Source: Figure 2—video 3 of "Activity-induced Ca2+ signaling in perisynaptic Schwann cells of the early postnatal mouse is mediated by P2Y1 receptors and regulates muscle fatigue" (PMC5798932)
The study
The authors image calcium in the Schwann cells of the diaphragm muscle of early postnatal mice, including the terminal/perisynaptic Schwann cells (TPSCs) that sit at the neuromuscular junction, and test how these cells respond to motor nerve activity and what those responses do.

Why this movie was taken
It is part of the basic description of calcium signals in this preparation, comparing two stimuli. The tissue is a postnatal day 7 Wnt1-GCaMP3 diaphragm, in which Schwann cells express the calcium sensor GCaMP3 (green, brighter when calcium rises). Left: phrenic nerve stimulated at 40 Hz for 45 s. Right: ATP (20 µM) added to the bath. The boxes surround a region that includes Schwann cells along preterminal and distal axon branches, lying between TPSCs. Label 20X is the magnification; the red number is a clock, apparently in seconds, from 0.05 to 59.85. No scale bar is visible. The times of stimulus onset and ATP addition are not stated, nor is whether a contraction blocker was present.

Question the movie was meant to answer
Does calcium change in Schwann cells, inside and outside the boxes, under each stimulus, and if so where and when?

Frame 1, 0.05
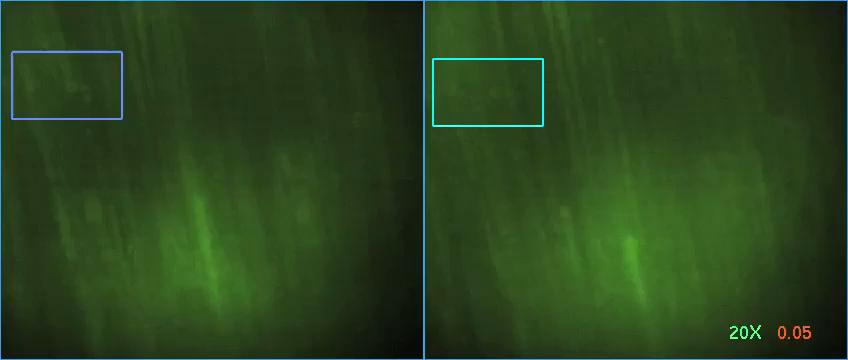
Schwann cells, the glia of this postnatal diaphragm, accompany the motor axons to the muscle: some ensheath the preterminal and distal branches, while TPSCs cap the nerve terminals at the neuromuscular junctions. When a motor nerve fires, its terminals release acetylcholine together with ATP. In work on other neuromuscular preparations, these transmitters act on glial muscarinic and purinergic receptors, and Gq-coupled receptors release calcium from the endoplasmic reticulum through IP3. GCaMP3 would report that rise.

The two stimuli ask different questions. Nerve firing delivers transmitter mainly where terminals release it, whereas bath ATP can reach every Schwann cell. If the axonal Schwann cells in the boxes answer ATP but not the nerve, they have the receptors and calcium stores but probably receive too little transmitter during firing; if they answer neither, they may lack the ATP-sensing machinery. The fibre pattern matches closely between the panels, so these are almost certainly two recordings of one field in one muscle, and the same Schwann cells can be compared directly.

For now the Schwann cells appear to be at rest. GCaMP3 is dim and diffuse in both panels, and no TPSC cluster or axonal Schwann cell in the boxes stands out. The one brighter elongated streak, present in both, is probably baseline signal from a nerve branch or tissue autofluorescence; a single frame cannot show a calcium rise.

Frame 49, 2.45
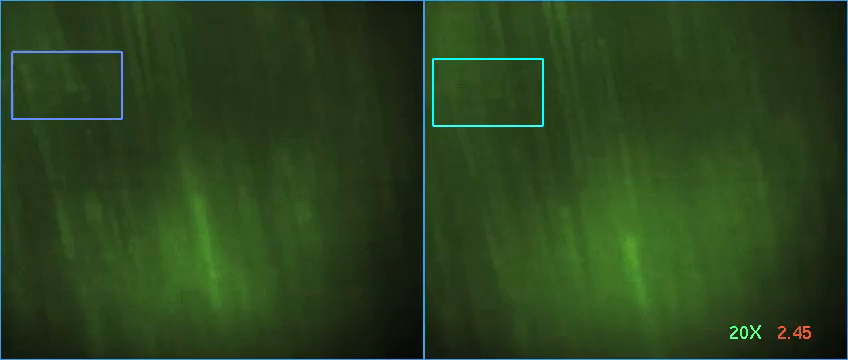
The Schwann cells stay at rest in both recordings: over these 2.4 s GCaMP3 does not rise in the TPSCs, in the axonal Schwann cells inside the boxes, or along any other branch. The bright streak also holds steady, which fits baseline signal or autofluorescence better than an ongoing calcium transient, though it does not separate the two. No cell shows a spontaneous transient either, so this stretch can serve as a baseline, but it is too short to rule out infrequent spontaneous activity.

The quiet does not tell us whether either stimulus has begun. Calcium release through Gq and IP3 typically takes from under a second to several seconds after the receptor is activated, and bath ATP must also diffuse into the tissue. The muscle fibres stay still as well, so the nerve is either not yet firing or contraction is blocked.

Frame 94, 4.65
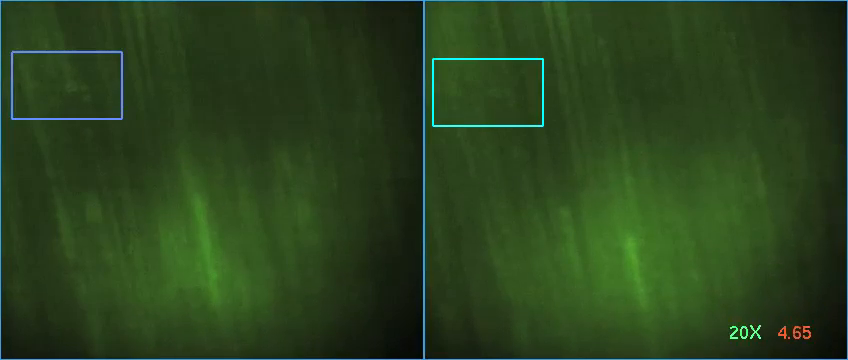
The Schwann cells remain at rest in both recordings. GCaMP3 does not rise above its small frame-to-frame flicker in the TPSCs, in the axonal Schwann cells inside either box, or along the other branches, and the bright streak keeps its shape and intensity. The faint texture inside the nerve-stimulation box was already there earlier, so it is resting signal rather than a new response.

The quiet now spans about 4.6 s. Had 40 Hz firing begun at clock zero, the axons would have carried more than 180 impulses by now, probably enough transmitter to engage the TPSCs' receptors if they are coupled to calcium release. The likelier reading is therefore that stimulation has not started or has only just begun. The ATP side is less informative, because ATP may not have been added yet or may still be reaching the cells. Neither panel can yet be scored as a failure to respond.

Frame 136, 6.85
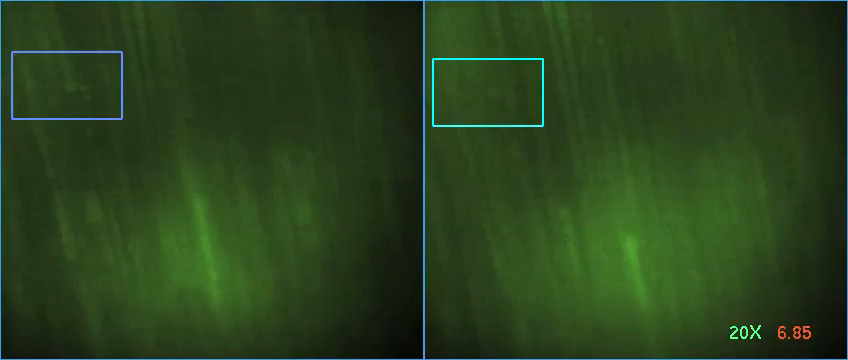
The Schwann cells are still at rest under both conditions. Between 4.65 and 6.85 s, GCaMP3 in the TPSCs, in the axonal Schwann cells inside the boxes and along the other branches varies no more than its frame-to-frame flicker. The bright streak does not spread or brighten either.

The signal also shows no slow upward drift. This argues against a gradual, tissue-wide calcium rise, such as one might expect if bath ATP were already reaching many responsive cells, although a small rise in individual cells could be lost in this diffuse background. The nerve side is equally quiet and the muscle fibres do not move, so the baseline now lasts almost 7 s. Stimulation that has not yet begun, or has only just begun, remains the likeliest explanation, and neither response can be judged yet.

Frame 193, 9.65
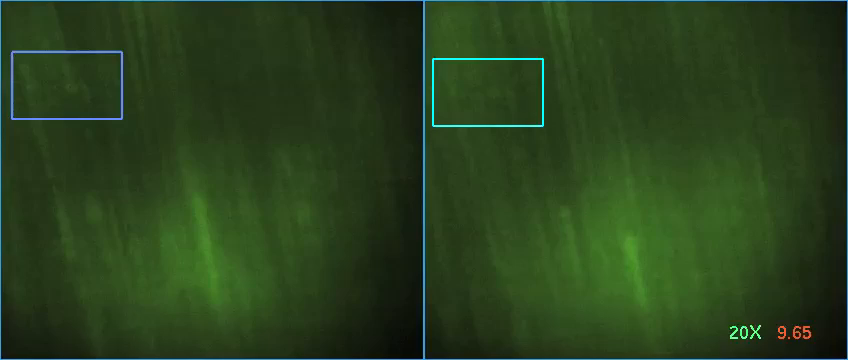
The Schwann cells are still at rest in both recordings. From 6.85 to 9.65 s, no TPSC, axonal Schwann cell inside the boxes or other branch shows a GCaMP3 rise that outlasts the flicker between neighbouring moments. The faint texture in the nerve-stimulation box and the bright streaks persist without growing or spreading, so no calcium wave is visible along the glia.

The duration of the train offers a new clue. If the movie contains all 45 s of stimulation, firing must begin by about 15 s, so a nerve-evoked response may be only seconds away. Continued silence well past that point would start to suggest weak coupling between nerve activity and glial calcium. ATP timing has no such limit. The still muscle fibres do not help date nerve firing, because a contraction blocker could keep them still during stimulation.

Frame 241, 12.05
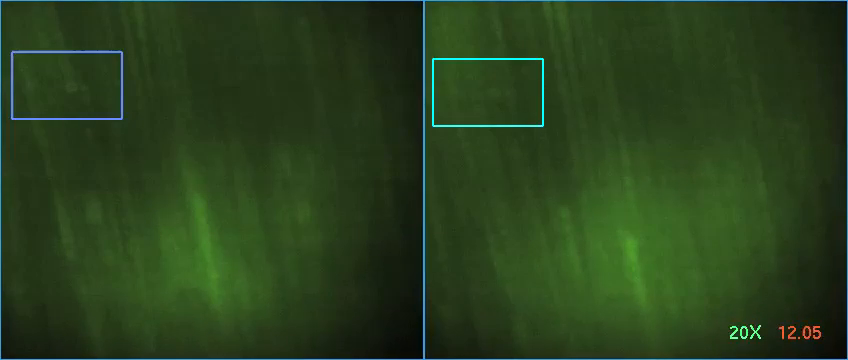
The Schwann cells have still not answered either stimulus. From 9.65 to 12.05 s, GCaMP3 in the TPSCs, in the axonal Schwann cells inside the boxes and along the other branches only flickers. The faint patches beside the bright streak in the nerve-stimulation recording sharpen and fade slightly from moment to moment without a sustained rise, so they do not count as calcium transients.

The quiet baseline now lasts 12 s. A Gq-IP3 response usually rises within seconds and then outlasts the flicker, so strong receptor activation has probably not occurred in either recording. If the whole 45 s train is in the movie, firing has to start within about the next 3 s, although neither its onset nor the arrival of ATP can be seen directly. The lack of any response in the boxes therefore still says nothing about whether axonal Schwann cells can sense nerve activity or ATP.

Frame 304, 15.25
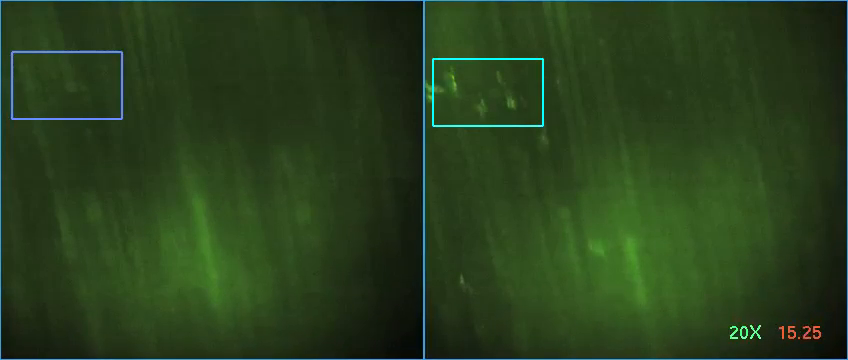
Schwann cells in the ATP recording have begun to release or admit calcium, so ATP has probably just reached them. GCaMP3 rises at about 14.1 s in two separate cells inside the box almost together, then by about 14.4–14.5 s in a third boxed cell, one at the box's edge, one just outside and a distant one, and from about 14.7 s in one beside the bright streak. The lit cells hold their signal, which separates this from flicker.

Dark gaps remain between them, so they are probably activated separately by arriving ATP, with cell-to-cell differences in delay, rather than by a continuous glial wave. The distant cell follows only about half a second after the first, so bath flow probably carries ATP across the tissue as well as diffusion. Metabotropic P2Y receptors acting through IP3 are likely, though P2X entry is possible. The compact patches are probably TPSCs, and no strand joins them along the axon branch yet.

The nerve-stimulated cells remain quiet. Their tissue has not shifted, so nothing yet marks the start of firing and this is too soon to call a failure.

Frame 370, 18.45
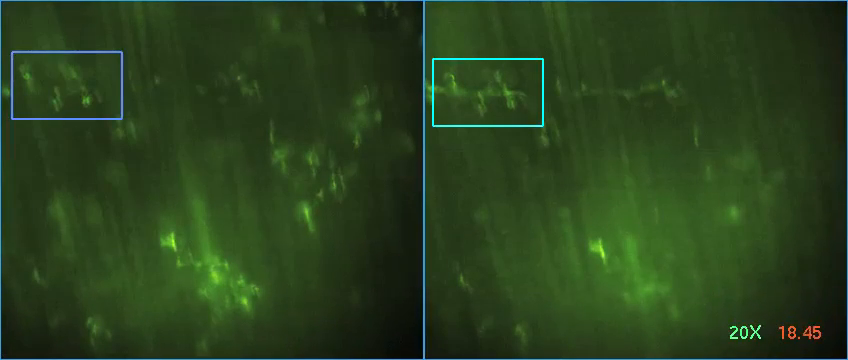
The motor nerve has started firing and the TPSCs have answered. The tissue in the nerve-stimulation recording shifts very slightly at about 15.4–15.6 s and does not spring straight back, as expected if firing starts and contraction is largely but not fully blocked. About 0.7 s later, from roughly 16.1 to 16.9 s, most TPSCs across the field raise calcium, then stay lit through 18.45 s. This near-simultaneous onset fits release at many terminals together, and the lag fits receptor and IP3 signalling. In companion recordings, muscles lacking P2Y1 receptors largely fail to answer the nerve although muscarine still raises their glial calcium, so ATP or its product ADP is a likelier trigger than acetylcholine.

In the nerve-stimulation box, GCaMP3 rises in separate patches with dark gaps between them. The same patches lit with ATP, supporting their identity as TPSCs. ATP also lights a thin strand linking them from about 16.5 s, and another beyond the box toward a distant cluster by 18.45 s. Axonal Schwann cells can therefore mount a calcium response, but they probably receive too little transmitter during firing.

The ATP strand follows the first TPSCs by about 2 s. The first far-side cell has already started to respond, while many others remain dark. Gradual ATP arrival fits this, although differences in sensitivity or spread between glia remain possible.

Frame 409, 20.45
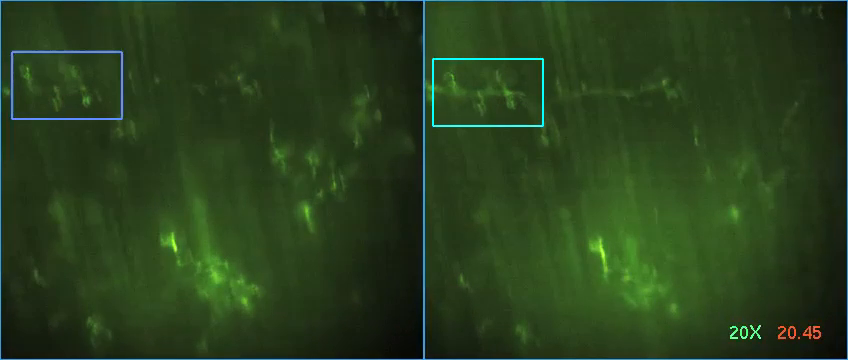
ATP is still recruiting Schwann cells, while the nerve-evoked response has reached its peak. In the ATP recording, GCaMP3 climbs gradually between 18.45 and 20.45 s in the large lower cluster, where a diffuse glow resolves into separate cells. A bright cell beside it lights further along its length, faint patches appear on the far side where TPSCs had already answered the nerve, and a diffuse band starts to glow between the box and the cell just outside it, probably another glia-lined branch. This slow, staggered recruitment fits ATP still spreading into the tissue, although different cell sensitivities could contribute.

The axonal strand in the ATP box stays lit and its continuation beyond still brightens, so their calcium elevation is sustained. In the nerve-stimulation recording most TPSCs peaked at about 18–20 s; several, including one boxed cell and the bright cell, have already lost up to about a tenth of their signal, while one far-side cell is still rising. Continued release probably keeps most receptors engaged. No strand has joined the boxed patches several seconds after their onset, which strengthens the view that nerve-evoked calcium stays largely local to the terminals and weakens the idea of a merely delayed axonal response.

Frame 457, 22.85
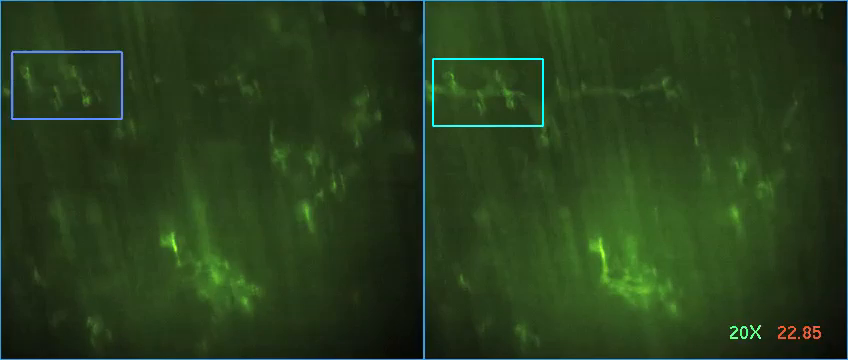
ATP is now recruiting axonal-looking Schwann cells beyond the box, while nerve-evoked calcium has begun to fall. In the large lower cluster, GCaMP3 rises many-fold and by 22.5 s resolves into a continuous strand running from the bright cell along the cluster's edge. Nerve firing lit only separate patches here, plus a short process of the bright cell, and the stretch of strand just below that process shows no nerve-evoked rise. This is probably a second group of axonal Schwann cells answering ATP far more strongly than the nerve.

More far-side TPSCs answer ATP, in places that had already responded to the nerve. Cells farther from the box generally light later, which favours spreading ATP. The order is not strict, because a far-side cell lit before this nearer strand, so sensitivity probably differs too.

In the nerve-stimulation recording the loss is now clear and unequal: the bright cell and far-side TPSCs fall by roughly a tenth, the centre of the lower cluster by a quarter and one boxed patch by more than a third. Early receptor desensitisation, store depletion or weakening release could each cause this.

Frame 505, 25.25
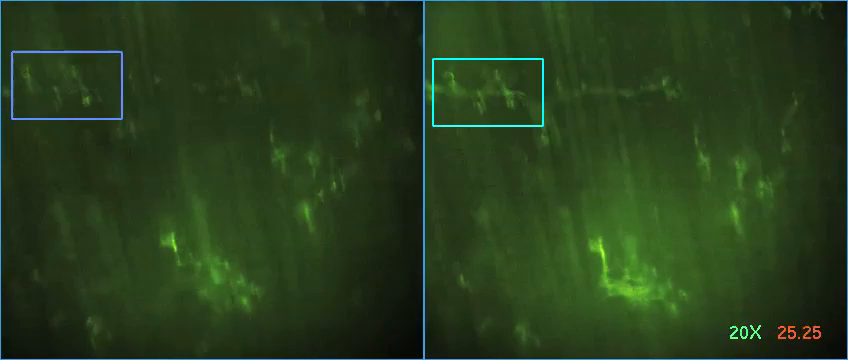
The nerve-evoked response is fading across the field, while ATP is still recruiting cells. In the nerve-stimulation recording, GCaMP3 falls further between 22.85 and 25.25 s: two boxed patches and the centre of the lower cluster lose about a third or more, whereas the bright cell, the cluster's outer end and one boxed patch lose only a tenth to a seventh. Neighbouring TPSCs thus differ in how long they sustain calcium, which uniform bleaching would not produce. If the train is still running, calcium is falling during firing: depressed transmitter release, receptor desensitisation or store depletion could each do this.

Under ATP, the second strand along the lower cluster's edge roughly doubles its signal and becomes one of the brightest structures, so axonal Schwann cells there respond strongly, only later than those in the box. Far-side TPSCs, including an elongated one at the edge, now brighten where nerve firing had already evoked calcium. The boxed cells eased from their first peak but now hold steady, so sustained agonist can maintain their calcium longer. That fits waning transmitter supply under nerve firing, though different receptors could explain it. No strand has appeared in the nerve-stimulation box.

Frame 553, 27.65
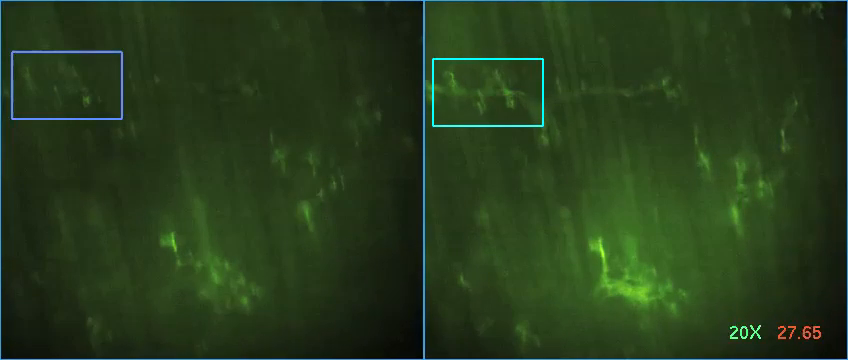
The nerve-evoked calcium response is now waning in all TPSCs, while the ATP-evoked response holds or still grows. In the nerve-stimulation recording, GCaMP3 falls gradually between 25.25 and 27.65 s. The boxed patches are faint except for one that lingers, the far-side TPSCs dim further, and the lower cluster continues its decline. The bright cell beside it holds best.

If firing began near 15.5 s, the 45 s train is only about a quarter done, so calcium is probably being cleared or returned to stores despite continuing impulses. The diffuse tissue background falls too, but hardly changes in the ATP recording of the same field. In companion recordings it falls far more after a 30 s train than after a 0.1 s burst, so this is probably an activity-linked change in the tissue, perhaps muscle metabolism, rather than bleaching. Boxed cells exposed to ATP stay bright after about 13 s, a slightly longer response than the nerve-evoked one. That favours weakening transmitter release over an inherent limit of the glia, although receptor desensitisation or a stronger ATP stimulus remains possible.

Under ATP, far-side TPSCs, including the elongated edge cell, brighten further, another part of the lower cluster lights, and the axonal strands persist. The nerve-stimulation box still shows none.

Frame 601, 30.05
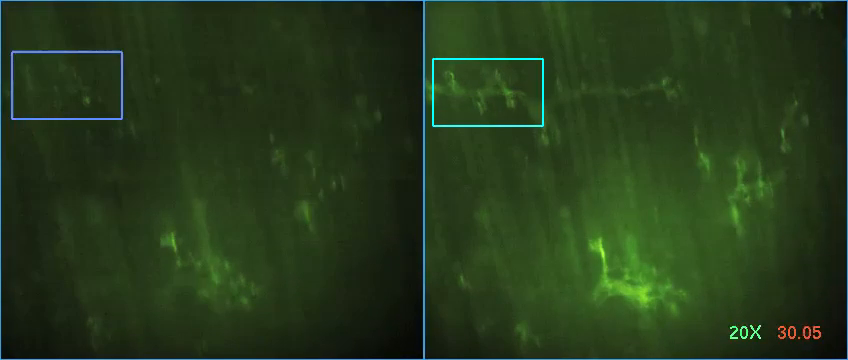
The nerve-stimulated TPSCs are still clearing calcium faster than they replenish it. Between 27.65 and 30.05 s, GCaMP3 falls by about a quarter in the bright cell and the far-side TPSCs and by a third in the lower cluster; one boxed patch keeps almost half of its peak while the others are barely above rest. All fade without a sudden step, at different rates, as expected if each TPSC's balance between release and pumping shifts gradually as its drive weakens or its receptors desensitise.

Under ATP, recruitment is not finished: new patches light on the far side, some between TPSCs that were already responding, and another spreads from the lower cluster's edge, 13 to 15 s after the first boxed cells. Such late joiners may lie deeper in the tissue or be less sensitive to ATP. The boxed cells and axonal strand also remain lit after roughly 15 s without clear dimming. By a similar time after onset, most of the nerve-evoked response in the box had gone, so the two stimuli differ in duration as well as in which Schwann cells they engage.

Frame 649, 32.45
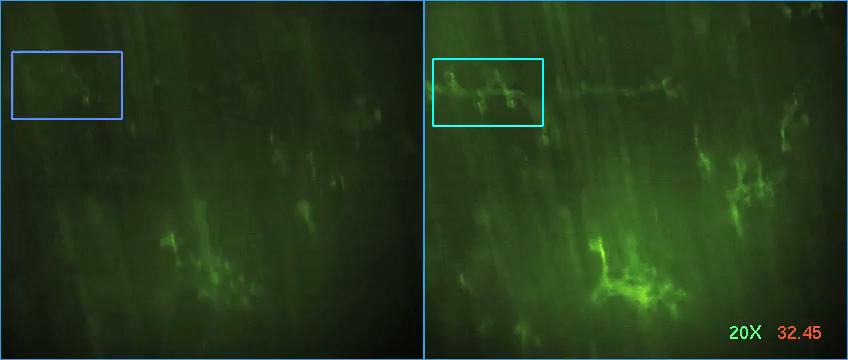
The nerve-stimulated TPSCs continue to lose calcium, with no sign of a second wave of release. Between 30.05 and 32.45 s, GCaMP3 more than halves at the outer end of the lower cluster, falls by about a third in one far-side TPSC and by more in another, and only one boxed patch is still discernible. The bright cell beside the cluster keeps a modest signal. If firing is still under way, as the 45 s duration implies, the remaining drive is too weak to balance calcium clearance.

Under ATP, the lower cluster and far-side TPSCs hold, and one more cell begins to light beside the elongated edge cell, nearly 18 s after the first responders. The boxed patches and the cell just outside the box, among the first to light, keep almost the same signal, and the axonal strand stays visible. Having activated first has therefore not yet made these cells fade first, which argues against rapid receptor desensitisation or store depletion under sustained ATP.

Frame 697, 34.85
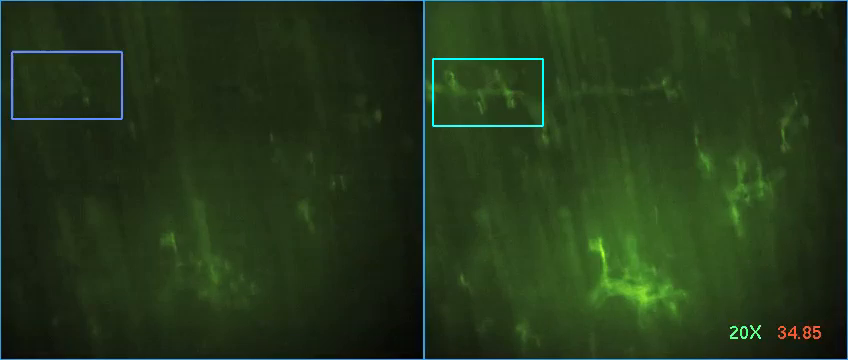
The nerve-stimulated TPSCs keep losing calcium as they approach a low level. Between 32.45 and 34.85 s, GCaMP3 falls by about a third in the bright cell and in one far-side TPSC, the outer lower cluster is almost at rest, and the last boxed patch dims. One small far-side patch holds its residual signal, but no cell clearly rebounds, so neither release from the terminals nor the glial stores appear to have recovered much while firing presumably continues.

Under ATP, late recruitment continues at the margins: a patch at the end of the lower cluster and the new cell beside the elongated edge cell brighten clearly. The established cluster and far-side TPSCs hold, some 10 to 18 s after they lit. By a similar time after nerve-evoked onset, TPSCs in this region were already clearly fading, so ATP's longer response is not just a result of their later start. The boxed patches remain almost unchanged after about 20 s, and the axonal strand persists. Calcium in both glial types is thus close to a steady state, as expected with agonist still present.

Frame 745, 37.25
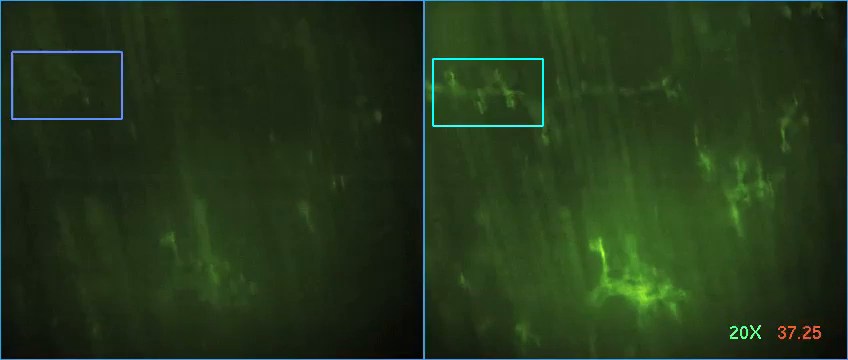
The nerve-stimulated TPSCs have nearly finished their decline. Between 34.85 and 37.25 s, GCaMP3 slips only slightly in the bright cell, the lower cluster and the far-side TPSCs, and the last boxed patch is barely distinguishable from rest. The bright cell and cluster can still be made out, although no TPSC stood out before stimulation, so they probably retain a little excess calcium. If firing continues, as the 45 s duration implies, this residue could reflect a weak remaining drive nearly matched by pumping, or simply slow clearance.

Under ATP, the far-side TPSCs and lower cluster hold without oscillating or recruiting new cells. The boxed patches stay lit some 23 s after onset, and the axonal strand remains visible, perhaps slightly dimmer beyond the box. Persistent agonist is therefore probably still sustaining calcium in both TPSCs and axonal Schwann cells, with at most slow adaptation. No strand has appeared in the nerve-stimulation box, about 20 s after its TPSCs responded.

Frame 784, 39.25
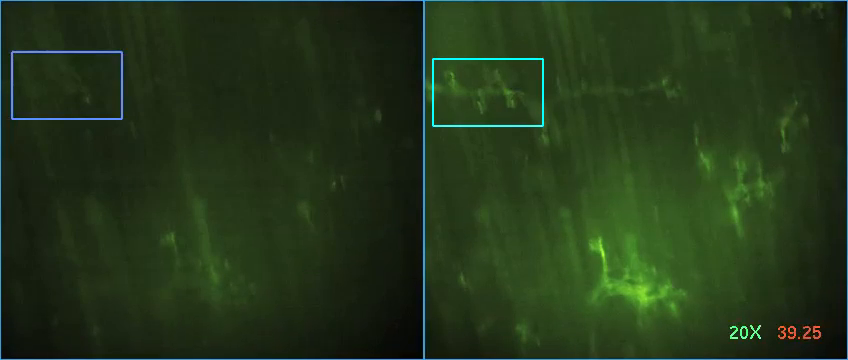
Most nerve-stimulated TPSCs sit near the bottom of their decline, but a few have stopped falling or begun to recover, while the ATP-treated Schwann cells keep their calcium high. Between 37.25 and 39.25 s, GCaMP3 still faintly marks the bright cell, which keeps dimming slowly. From about 38 s a small patch in the lower cluster starts to brighten slightly, one boxed patch and one far-side patch level off, and no axonal strand appears in the box. Stores that have partly refilled, or release recovering at individual terminals, could restart calcium locally.

Under ATP, the lower cluster, far-side TPSCs and boxed patches hold. The strand in the box and its continuation beyond it remain visible. A plateau this long, about 25 s in the first responders, probably needs more than one emptying of the endoplasmic reticulum. In many cells, store refilling and calcium entry from outside sustain such plateaus, but the movie cannot separate these sources. Slow ATP breakdown by surface enzymes could add to receptor adaptation later, although the bath should keep resupplying ATP.

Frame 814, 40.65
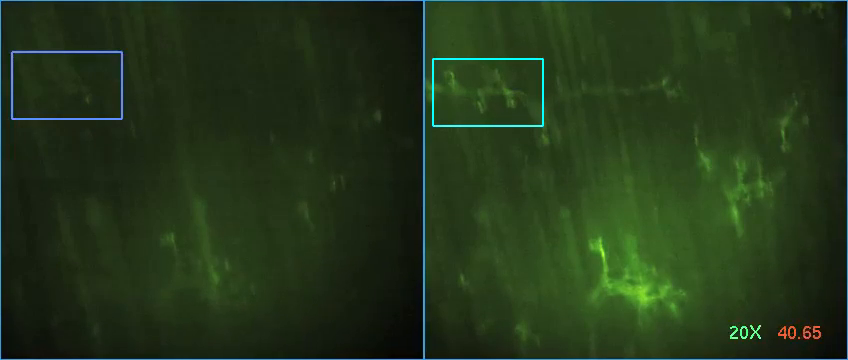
A few nerve-stimulated TPSCs are slowly regaining calcium, while the rest stay near rest. Between 39.25 and 40.65 s, GCaMP3 rises further in a small patch of the lower cluster and now also in a second one at the lower end of the bright streak; one boxed patch holds, the bright cell dims a little, and no axonal strand appears in the box. Both rising patches lit when firing began, and the middle of the streak does not brighten with them, so this is probably a second, weaker calcium rise in individual TPSCs, not a change in background. It is gradual and local, which fits stores refilling or release recovering at single terminals. If firing began near 15.5 s, a 45 s train would outlast the movie, so this rise would occur during continuing impulses.

Under ATP, the lower cluster, the far-side TPSCs and the boxed patches with their linking strand all stay lit without oscillating, and the late cell beside the elongated edge cell still brightens slightly. This steadiness fits persistent agonist holding calcium release or entry close to balance with pumping, and any adaptation is too slow to show in so short a time.

